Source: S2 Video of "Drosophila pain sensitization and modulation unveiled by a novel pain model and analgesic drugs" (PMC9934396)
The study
The authors express the human capsaicin receptor TRPV1 in the nociceptive multidendritic (md) sensory neurons of Drosophila, using md-Gal4 and UAS-TRPV1, and test how larvae and adult flies respond to capsaicin and to drugs added to the food.

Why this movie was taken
It records the response of an adult md-TRPV1(3) fly (one copy of md-Gal4, three copies of UAS-TRPV1) to capsaicin food. The fly was starved for 18 hours, then transferred to food containing 5 mM capsaicin and recorded with a video camera. Flies in the related feeding assays were 5-day-old males; the caption does not give age or sex here. It is a single colour view in a round field with black surround; there is no fluorescent marker. The small box at the bottom reads approximately "Artech365", apparently a software mark. Nothing else is labelled. Frame interval, playback speed and scale are not given; many of the 1059 frames are duplicates (about 352 distinct).

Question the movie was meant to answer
What does a hungry fly of this genotype do when it is given capsaicin-containing food?

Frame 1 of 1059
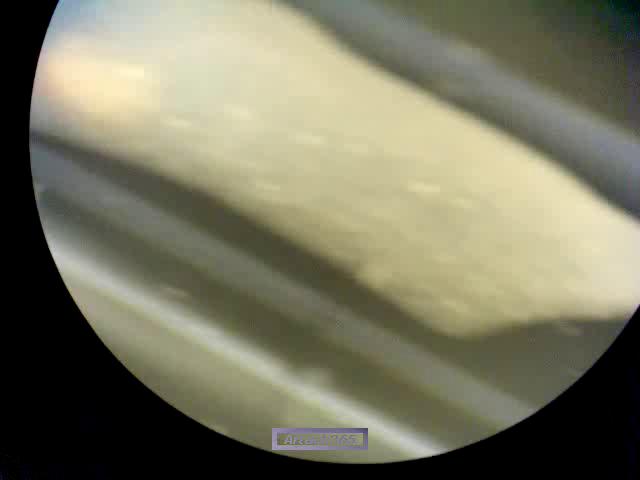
The system is a hungry adult fly whose pain-sensing pathway has been given a new chemical trigger. Multidendritic neurons spread branched endings beneath the cuticle; in larvae some of them detect harsh touch and heat and drive escape. In other work several of these cells survive metamorphosis in the adult abdomen, and one larval nociceptor keeps a branched arbor throughout adult life [PMC2762467]; where else md-Gal4 acts in this adult is not known here. The driver makes these neurons produce human TRPV1, a cation channel that capsaicin opens from within the membrane; the resulting sodium and calcium influx should depolarise the cells and make them fire. Three UAS copies probably mean more channel. Capsaicin may not be neutral without TRPV1, though: wild-type flies have been reported to avoid it, dependent on their own channel gene painless [PMC7305228].

Eighteen hours of starvation pushes the other way, since hunger strengthens the taste circuit that extends the proboscis [PMC9292995]. The test therefore sets hunger against induced nociception, which could produce refusal, interrupted feeding, or an effect only after capsaicin is swallowed or absorbed.

No behaviour can be read yet: a pale mass that may be food lies between what look like the walls of a tube, and a blurred tan patch at the edge of the view could be the fly, but no head, legs or wings are resolved.

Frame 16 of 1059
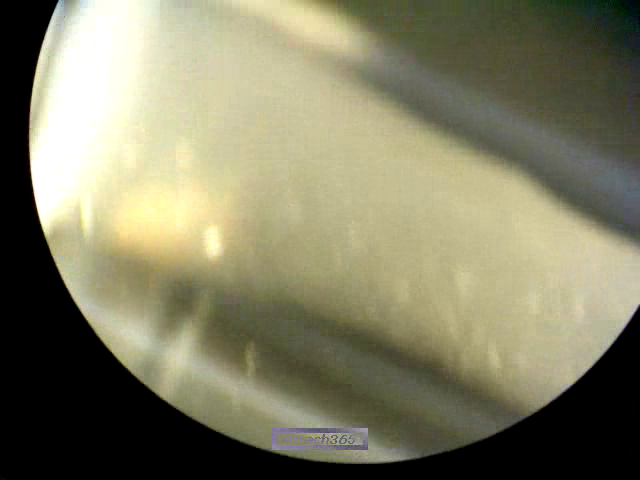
The fly is probably the blurred tan body that now lies against the pale mass, and it seems to be walking toward the bright end of the tube. Between about frames 9 and 15 the tube's specks and wall marks keep their spacing and shift one way, while the tan body shifts the other way along the tube. Turning the tube about its long axis would displace objects sideways rather than along it, so self-driven movement is the likelier explanation, although no head, wings or proboscis can be made out and a tilting tube remains possible.

Starvation is known to raise locomotion in adult flies [PMC5042652], so walking alone says nothing about capsaicin. TRPV1 can only act once capsaicin reaches the expressing neurons, probably by ingestion or by crossing thin cuticle after contact, and neither step is visible. The start of exposure, and so any delay before a response, cannot be set from these frames; whether the speckled pale mass is the food is also unconfirmed.

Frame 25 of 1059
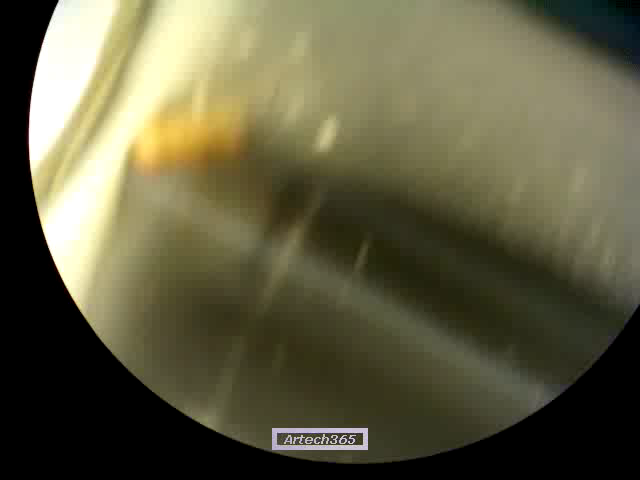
The fly is probably still walking toward the bright end of the tube, but no response to capsaicin can be read. The compact tan body has become more distinct as it nears that end, and its colour would fit adult cuticle. It keeps drifting along the tube relative to the specks, while specks and wall marks move together; since the view first showed it, it has passed them by about two of its own lengths. The displacement runs along the tube, so a tube turned about its long axis would not produce it, though tilting could add some. No head, legs, wings or proboscis can be resolved through the streaking, so a piece of food is not fully excluded.

Walking of this kind fits hunger-driven searching. It cannot be called approach to food, because the specks' fixed spacing to the wall suggests that they lie on the tube surface, which weakens my earlier reading of the speckled pale area as food. TRPV1 activation remains unshown, because neither contact with food nor ingestion is visible.

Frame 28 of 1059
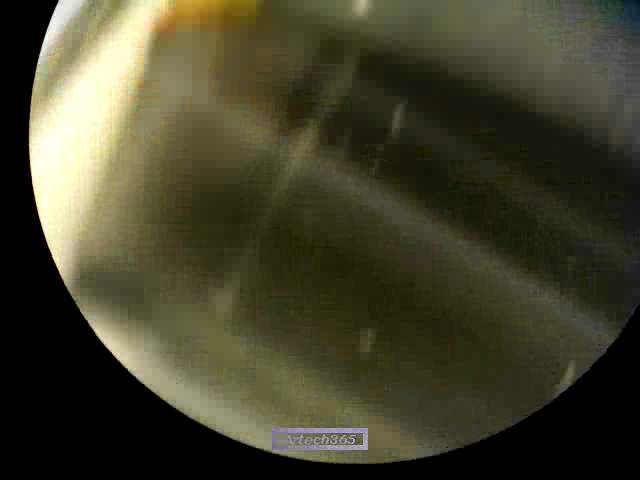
The probable fly leaves the view over this short interval without showing any behaviour that can be read. The tan body beside the bright end is carried almost out of the field along with the neighbouring speck, by nearly the same distance and in the same direction, so most of this displacement comes from the moving tube. Its steady advance past the specks has slowed at most to a small residual drift, which would fit a walking fly pausing or slowing, though the interval is too short and blurred to be sure.

The blocky outline still lacks a head, wings or legs, so the identification rests on its earlier movement along the tube. The newly exposed lower part of the tube contains no recognisable fly. Capsaicin contact, swallowing and TRPV1-driven firing all remain undemonstrated; the camera or tube is probably still being moved to follow or find the animal.

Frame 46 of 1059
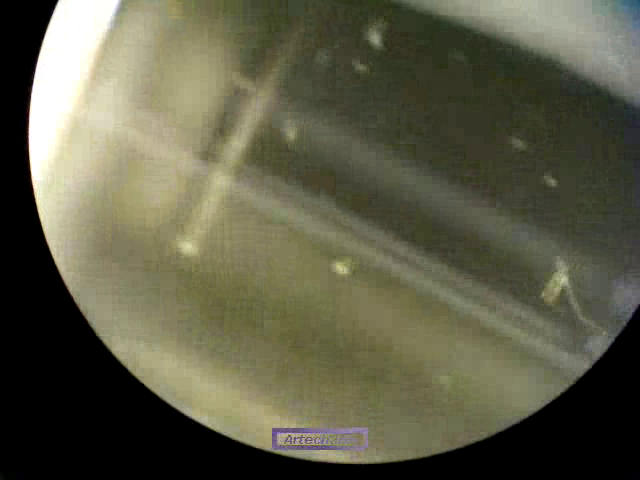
The fly still shows no response that can be read, and capsaicin's action on the TRPV1-expressing neurons remains untested at this point. The view has become clearer, exposing specks and a small forked object along the tube, but none has a recognisable head, wings or proboscis. The forked object resolves into a compact tan part with a thin strand, which might suggest a body and an appendage. Its spacing from the nearest speck changes only slightly, though, while both shift together, so debris or a mark on the tube fits better than a walking fly. A motionless fly cannot be ruled out.

The specks sharpen along with the tube's edges, which supports placing them on its surface. The pale patches emerging near the bright end could be food, but no animal is seen touching them. The lack of visible movement therefore says nothing about whether hunger or nociception is winning; the camera or tube is probably still being positioned.

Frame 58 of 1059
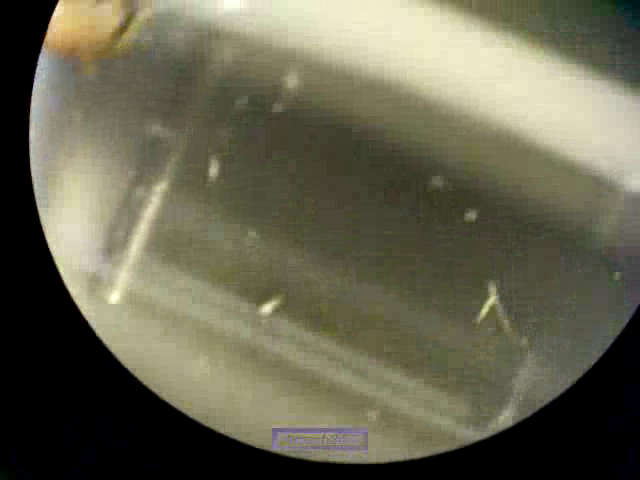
The fly has probably come back into view, but it still shows no behaviour that could report capsaicin's effect. A rounded orange-tan body with a dark oblique line and small points along its lower margin now lies at the edge of the field, at the same end of the tube where the tan body was lost. Its colour and dark markings could be adult cuticle with abdominal bands, and the points could be leg tips. It is cut off and blurred, though, with no definite head, wings or proboscis, so the identification is not secure.

Its appearance cannot be read as walking: the specks and tube streak together and then settle in new positions, so the moving view probably uncovered it. The forked object keeps its two-armed form and travels with the specks, which further supports debris.

The fly's posture and distance from food are still unknown. Neither hunger-driven feeding nor TRPV1-driven nociception can yet be inferred.

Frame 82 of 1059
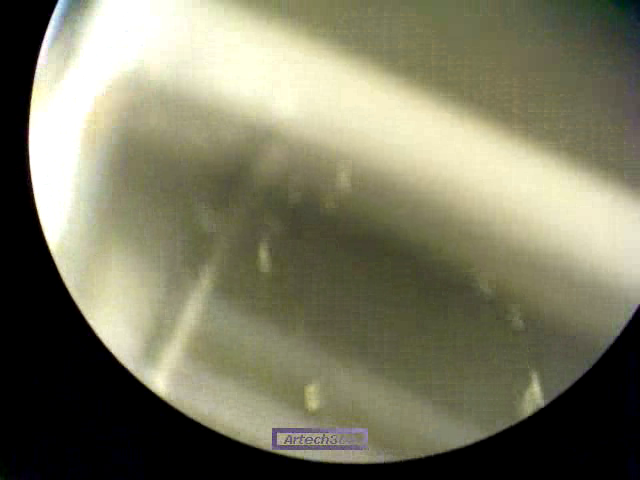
The tan body again moves independently of the tube and shows what looks like a leg, so it is very probably the live fly, but no response to capsaicin can be assigned to it. From frame 62 to 78 the specks and forked debris keep their spacing to the tube's bright cross-line, while the body edges farther from that line. By frames 75–79 it looks narrower and darkly striped, with a thin strand that is probably a leg reaching toward the wall. By frame 82 glare covers the place where the tube's shift should have carried it, so it may simply be hidden.

Walking or turning at the bright end would fit this, and starvation is known to raise locomotion in adult flies [PMC5042652]. With no food contact or proboscis extension visible, the movement cannot be read as nociceptive escape driven by TRPV1 firing, or told apart from hunger-driven searching or the effect of handling.

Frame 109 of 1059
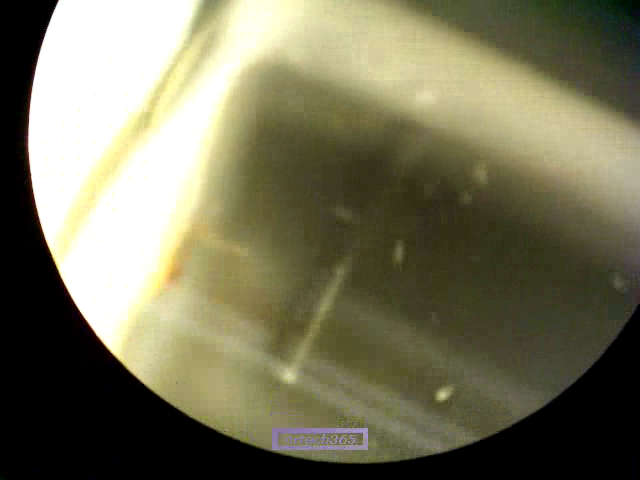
The fly is very probably back in view at the bright end and moving under its own power, although it still shows no response that can be assigned to capsaicin. A thin tan strand is faintly visible at the bright edge by about frame 99–101 and keeps its place beside a wall speck through 105; an orange-red patch then comes in next to it by frames 105–109. That stretch of wall was already exposed without the patch, and the specks and bright cross-line keep their spacing meanwhile, so tube movement alone does not explain the arrival.

A planted leg followed by the body would fit this sequence, with the red patch an eye or abdominal cuticle. Colour fringing at the glaring edge could account for some of the red, but not easily for the strand.

The fly is then mobile and its legs still work. Starvation-driven searching would fit, as would agitation from handling or TRPV1-driven nociceptor firing; without visible feeding or proboscis extension, these cannot be separated.

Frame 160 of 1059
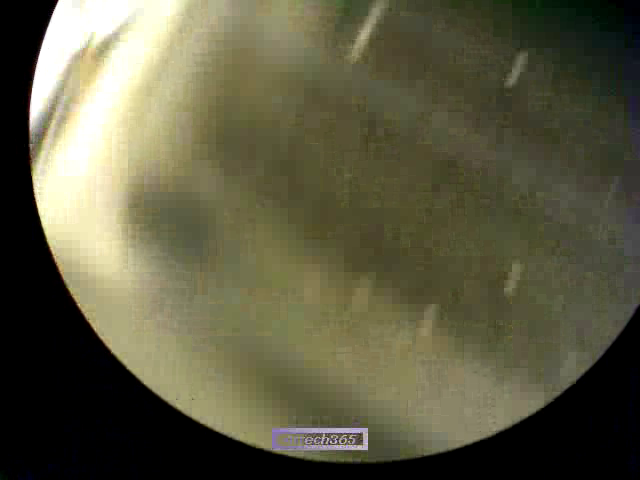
The fly is very probably walking along the bright end of the tube, which is the firmest sign so far of self-driven movement. Between frames 117 and 126 the cross-line and specks hold almost still, yet the orange-tan body slides along the bright edge past the pale paired lines. Its thin strand, probably a leg, also swings from one side of those lines to the other. Colour fringing would not do this, so that alternative is now much weaker.

The body is gone by frame 135, and an orange patch farther along the same edge at frame 151 fits continued travel in that direction. The blurred sweep at frame 160 leaves a dark smudge that cannot be identified.

Locomotor circuits therefore still seem to work, without obvious immobility. Hunger-driven searching could produce this walk, as could agitation from TRPV1-driven firing or handling. Whether the bright end holds food is unclear, and no proboscis extension is visible.

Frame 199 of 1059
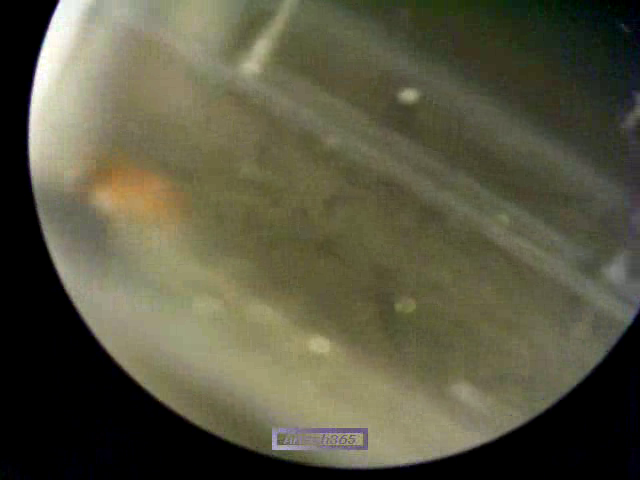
The fly is very probably still walking, and it now leaves the bright end and heads down the tube. The dark smudge, left unidentified before, keeps a nearly constant spacing to the nearby specks, so it moves with the tube. The coloured body barely shifts against these landmarks between frames 173 and 179, moves a little by 186, then passes the smudge quickly by 199. As it goes, its outline changes from a compact patch to a longer one. That suggests a turn exposing the flank, although blur may add to the length and no leg or head is resolved.

A pause followed by a brisk walk implies that central drive and leg motor circuits still work. If the bright end holds the capsaicin food, this could be withdrawal after TRPV1-driven nociceptor firing. But food contact and proboscis extension have not been seen, and intermittent walking is also normal in hungry, searching flies, so the departure alone does not show aversion.

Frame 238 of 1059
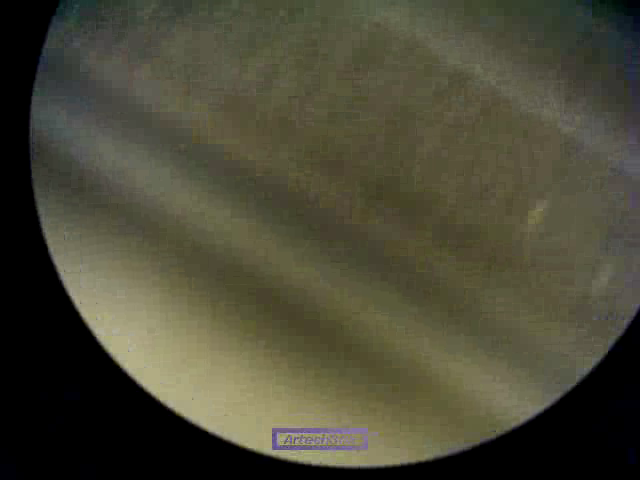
The fly very probably keeps walking down the tube, away from the bright end, until the view loses it. Between frames 199 and 205 the specks, cross-line and forked debris shift toward the bright end, while the orange-tan body advances the opposite way, so the tube's motion cannot have carried it. Pale projections trail behind the body at frame 205 and could be legs or a wing tip, although blur leaves this uncertain.

This supports sustained, directed walking rather than a brief start, so the leg motor circuits are still working. Whether TRPV1-driven nociceptors are driving it is still open: hunger-driven searching could look the same, and neither food contact nor proboscis extension has been seen.

From frame 212 the view jumps to another stretch of wall, and no fly can be recognised through frame 238. That disappearance says nothing about escape or collapse, so its behaviour is unknown for the rest of this interval.

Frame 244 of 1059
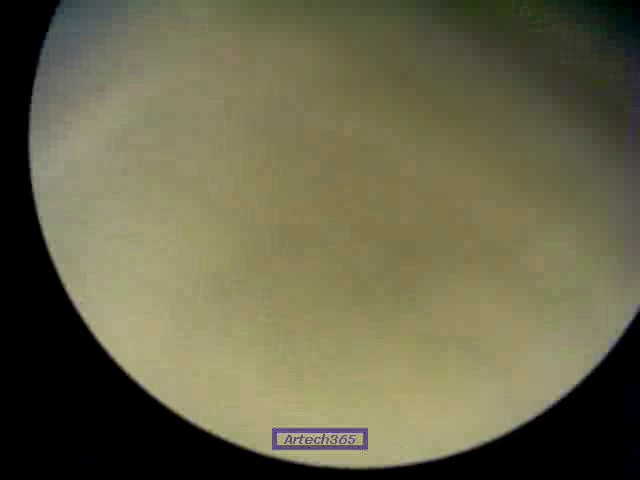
The fly is out of view for this whole interval, so nothing can be said about its response to capsaicin. The tube wall slides out of the field between frames 239 and 243, and by frame 244 only a smooth, pale expanse remains, with no body, legs or walking movement. The faint darker patch in its middle has no edge and barely changes from frame 243 to 244, so it should not be taken for the animal; it is probably out-of-focus background beside the tube.

The gap matters because the fly was walking when last seen, and feeding, continued walking or a loss of coordination could each begin unseen. If capsaicin has reached the TRPV1-expressing neurons, channel opening and firing would continue regardless of the view. Any change in the fly's posture or gait when it reappears therefore cannot be timed precisely.

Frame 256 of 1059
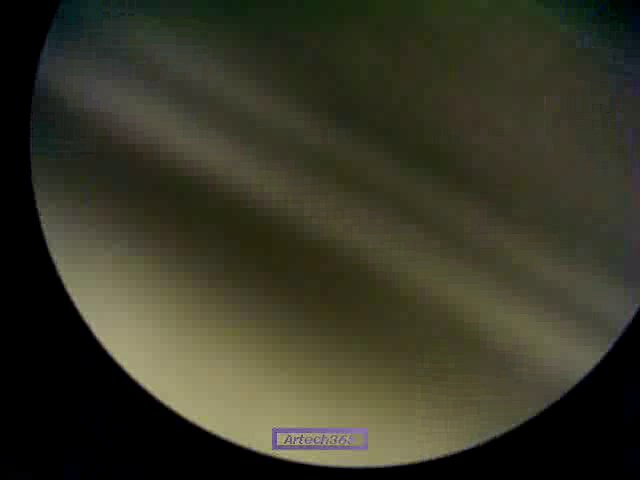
The fly remains out of view, so its response to capsaicin still cannot be read. The tube wall crosses a corner of the field around frame 247, is almost out again by 251, and sweeps across most of the field by frame 256 as blurred parallel bands, with no body or legs among them; a small animal could be hidden by that blur. The faint central patch stays in place as the wall moves, which supports the earlier view that it is background.

Hunger and any TRPV1-driven firing presumably continue unseen. When the fly reappears, its posture and gait will be informative: coordinated walking would argue against strong motor disruption, whereas an overturned or uncoordinated fly would point to a more severe effect, though either could have begun during this gap.

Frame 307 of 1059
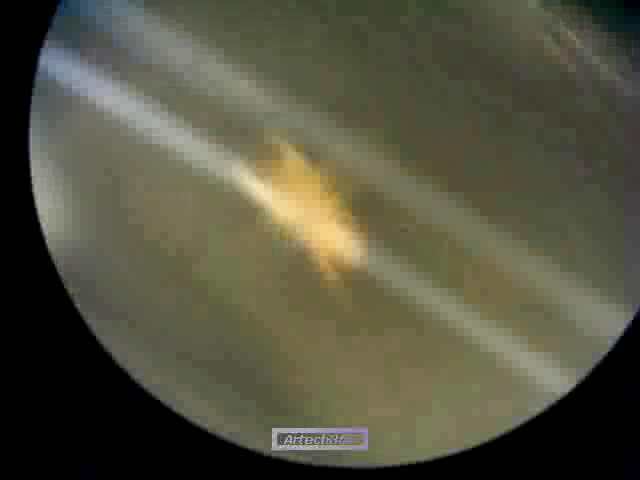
The fly is very probably back in view and still mobile, but its coordination and any capsaicin response remain unreadable. After an empty stretch, an orange-tan body with fine projections, probably legs or a wing, is present at frame 290. By frame 299 it lies farther along the tube, but a small pale speck above it moves with it, so the tube may have carried both; a thin, leg-like strand is also sharper, perhaps only through focus.

Better evidence of self-movement comes from frames 281 and 307, where the bright lines and pale patch return to similar places and the fly now occupies what was bare wall. It also looks longer, which fits a turn or a change of posture.

Some leg motor drive therefore probably persists, which argues against complete immobility. Hunger-driven searching, agitation from TRPV1-driven nociceptor firing, or early loss of coordination are all still possible; I cannot tell whether the fly is upright, and see no proboscis extension or food contact.

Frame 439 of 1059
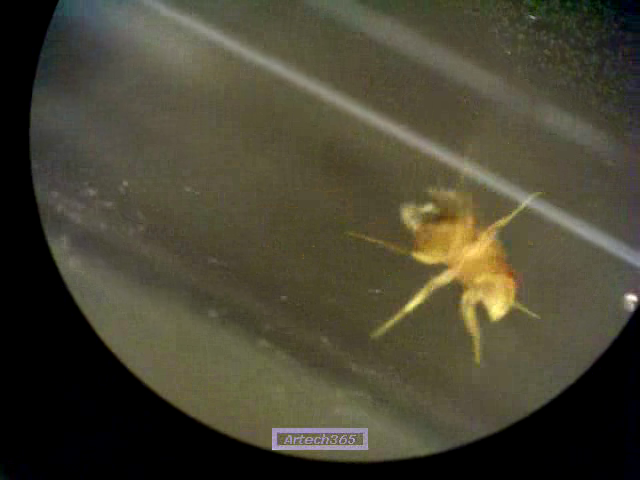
The fly is now clearly visible, keeps a coordinated stance and repeatedly extends its proboscis, so capsaicin has produced neither collapse nor silence of the mouthparts. By about frame 320 it is resolved as an adult, with a red eye, an abdomen with a dark rear end that fits a male, and long legs that meet under the thorax. This is probably its underside, seen through the wall it is gripping. Its middle legs stay braced while the forelegs change position, and between frames 417 and 439 it advances headfirst past what appear to be the same two specks, which makes an overturned fly sliding with the tube unlikely.

The pale, blunt proboscis juts from the lower head at frames 345–369, is withdrawn into a rounded face at about 373–409, and comes out again from 413 into the walk. No leg touches it, so the fly is probably probing the wall with it; hunger is known to favour extension [PMC9292995]. Whether its tip meets the wall or any food residue cannot be seen, so tasting is possible, while ingestion and TRPV1-driven nociceptor firing remain undemonstrated.

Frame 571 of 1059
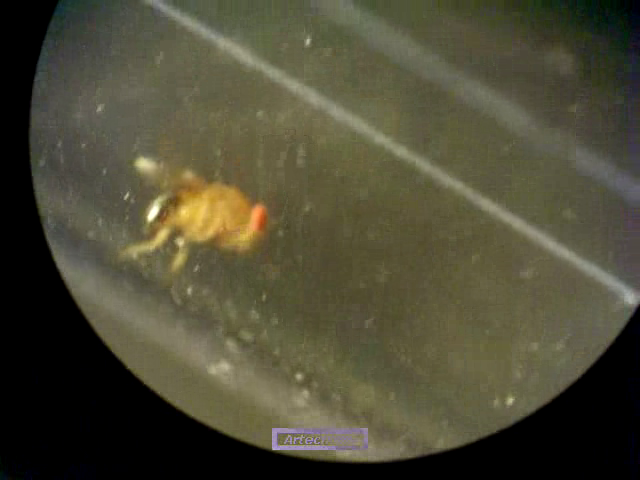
The fly walks on headfirst with its proboscis out, then stops and stands on braced legs, so capsaicin has still not produced a visible collapse. At frames 447–459 it advances and rolls from underside to flank view, the blunt proboscis leading and what seems to be the same bright speck falling behind it; blur then hides its gait. When it is sharp again at 515–523 a thick pale part, probably the proboscis with a foreleg along it, reaches down from the lowered head. At 529–535 the forelegs are drawn together below the face, and from about 541 one rests ahead of the fly. From frame 529 body and wall specks shift by similar amounts, so it stays largely in place.

The hind legs reach toward the wall throughout, which suggests maintained leg tone and postural control. Extending the proboscis while walking fits a hungry fly sampling its surface; bringing forelegs and mouthparts together afterwards looks like the start of grooming. The bright edge ahead at frames 503–519 may be the tube's end or food, but the fly does not reach it, so feeding and TRPV1-driven aversion both remain undemonstrated.

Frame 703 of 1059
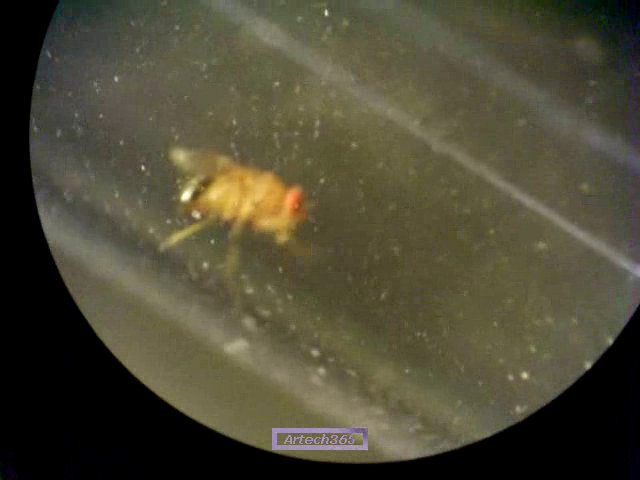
The fly stays in one place and cleans its extended proboscis with its forelegs. From about frame 577 the head dips, the proboscis comes out to roughly three eye-heights below the eye with a rounded pale tip, and it stays out until about 613 while the forelegs, seen separately from thorax to foot, lie against it and shift along it. It is then withdrawn, and the forelegs fold under the face; a second, brief extension follows at about 645–655, again with a foreleg reaching past it. The hind leg stays braced and the body holds nearly the same place relative to the wall specks.

Sweeping the forelegs down an extended proboscis is a recognised fly cleaning movement [PMC4136539], so extension here is not feeding: nothing lies at the tip but the fly's own legs. The earlier idea of falling locomotor drive becomes less likely, since leg control and balance continue. Contact chemicals such as bitter quinine can trigger grooming in flies [PMC4107972]. Capsaicin on the mouthparts, acting through TRPV1-expressing neurons or the fly's own irritant-sensing cells, could do the same, but ordinary cleaning looks alike.

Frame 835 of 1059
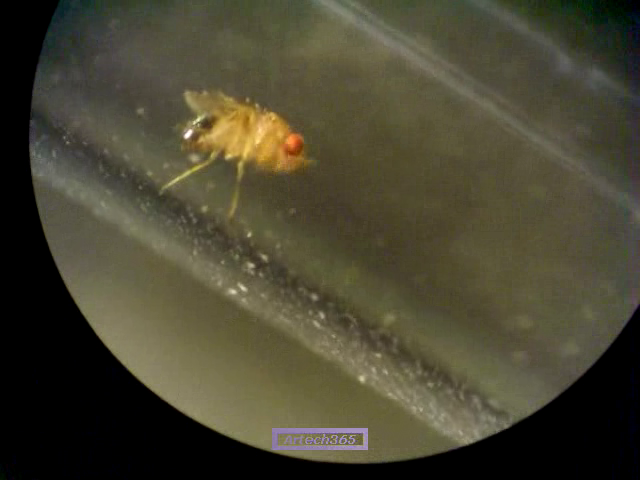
The fly keeps cleaning its mouthparts and head, and the proboscis is now seen to go out and in repeatedly between its forelegs. The middle and hind legs hold their stance and the body keeps its spacing to a nearby wall speck. The blunt proboscis is out at about frames 709–717, 731–749, 757 and 771–783, each time with the forelegs passing beside or below its rounded tip and reaching ahead of it. It is then withdrawn: at 801–809 the two forefeet are held together below the head, as in leg rubbing, and around 835 the forelegs are drawn up under the face. There the lower head blurs while the eye and standing legs stay sharp, which fits rapid head sweeps.

Alternating sweeps and foreleg rubbing is known fly cleaning behaviour, the rubbing removing what the legs picked up, although single strokes are not resolved. Such selective use of forelegs and proboscis implies intact motor control, without visible paralysis or escape. The attention to the mouthparts would fit something irritating on them, such as capsaicin exciting TRPV1-expressing neurons, but dust or ordinary cleaning could also prolong it. No feeding is visible.

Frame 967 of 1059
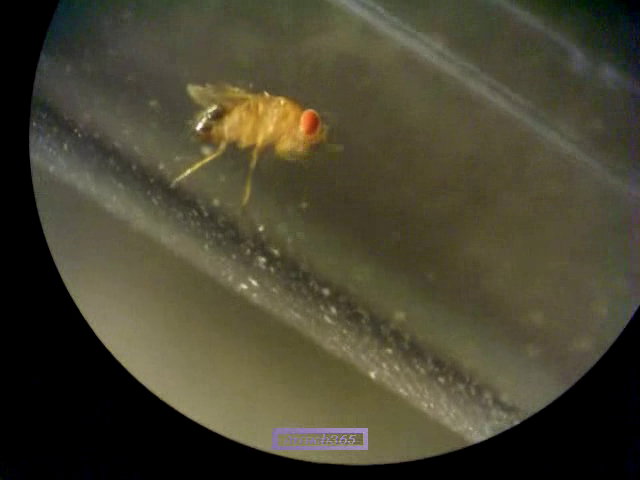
The fly is still grooming its front end, and two long proboscis extensions stand out. Its middle and hind legs keep their footholds relative to the wall specks. The proboscis comes out at about frames 845–869, curling under the head toward the body at 857–861 while the forelegs lie along it, and again at about 919–953, when both forefeet are drawn past its rounded tip. Between these bouts it is withdrawn and the forelegs fold beneath the head or rub ahead of it; by 967 they are drawn up under the face once more. The eye's outline changes as the head turns, which fits presenting the head to the legs. Single strokes remain unresolved.

In other fly work, head cleaning, which includes the proboscis, suppresses cleaning of the abdomen and wings while the front end is still stimulated [PMC4136539]. No switch to hind-leg grooming is seen here, so anterior sensory drive probably persists. Capsaicin on the mouthparts, through TRPV1-expressing neurons or the fly's own irritant sensors, could supply it, but so could dust. The proboscis meets only the fly's own legs, so the fly neither visibly feeds, flees nor collapses.

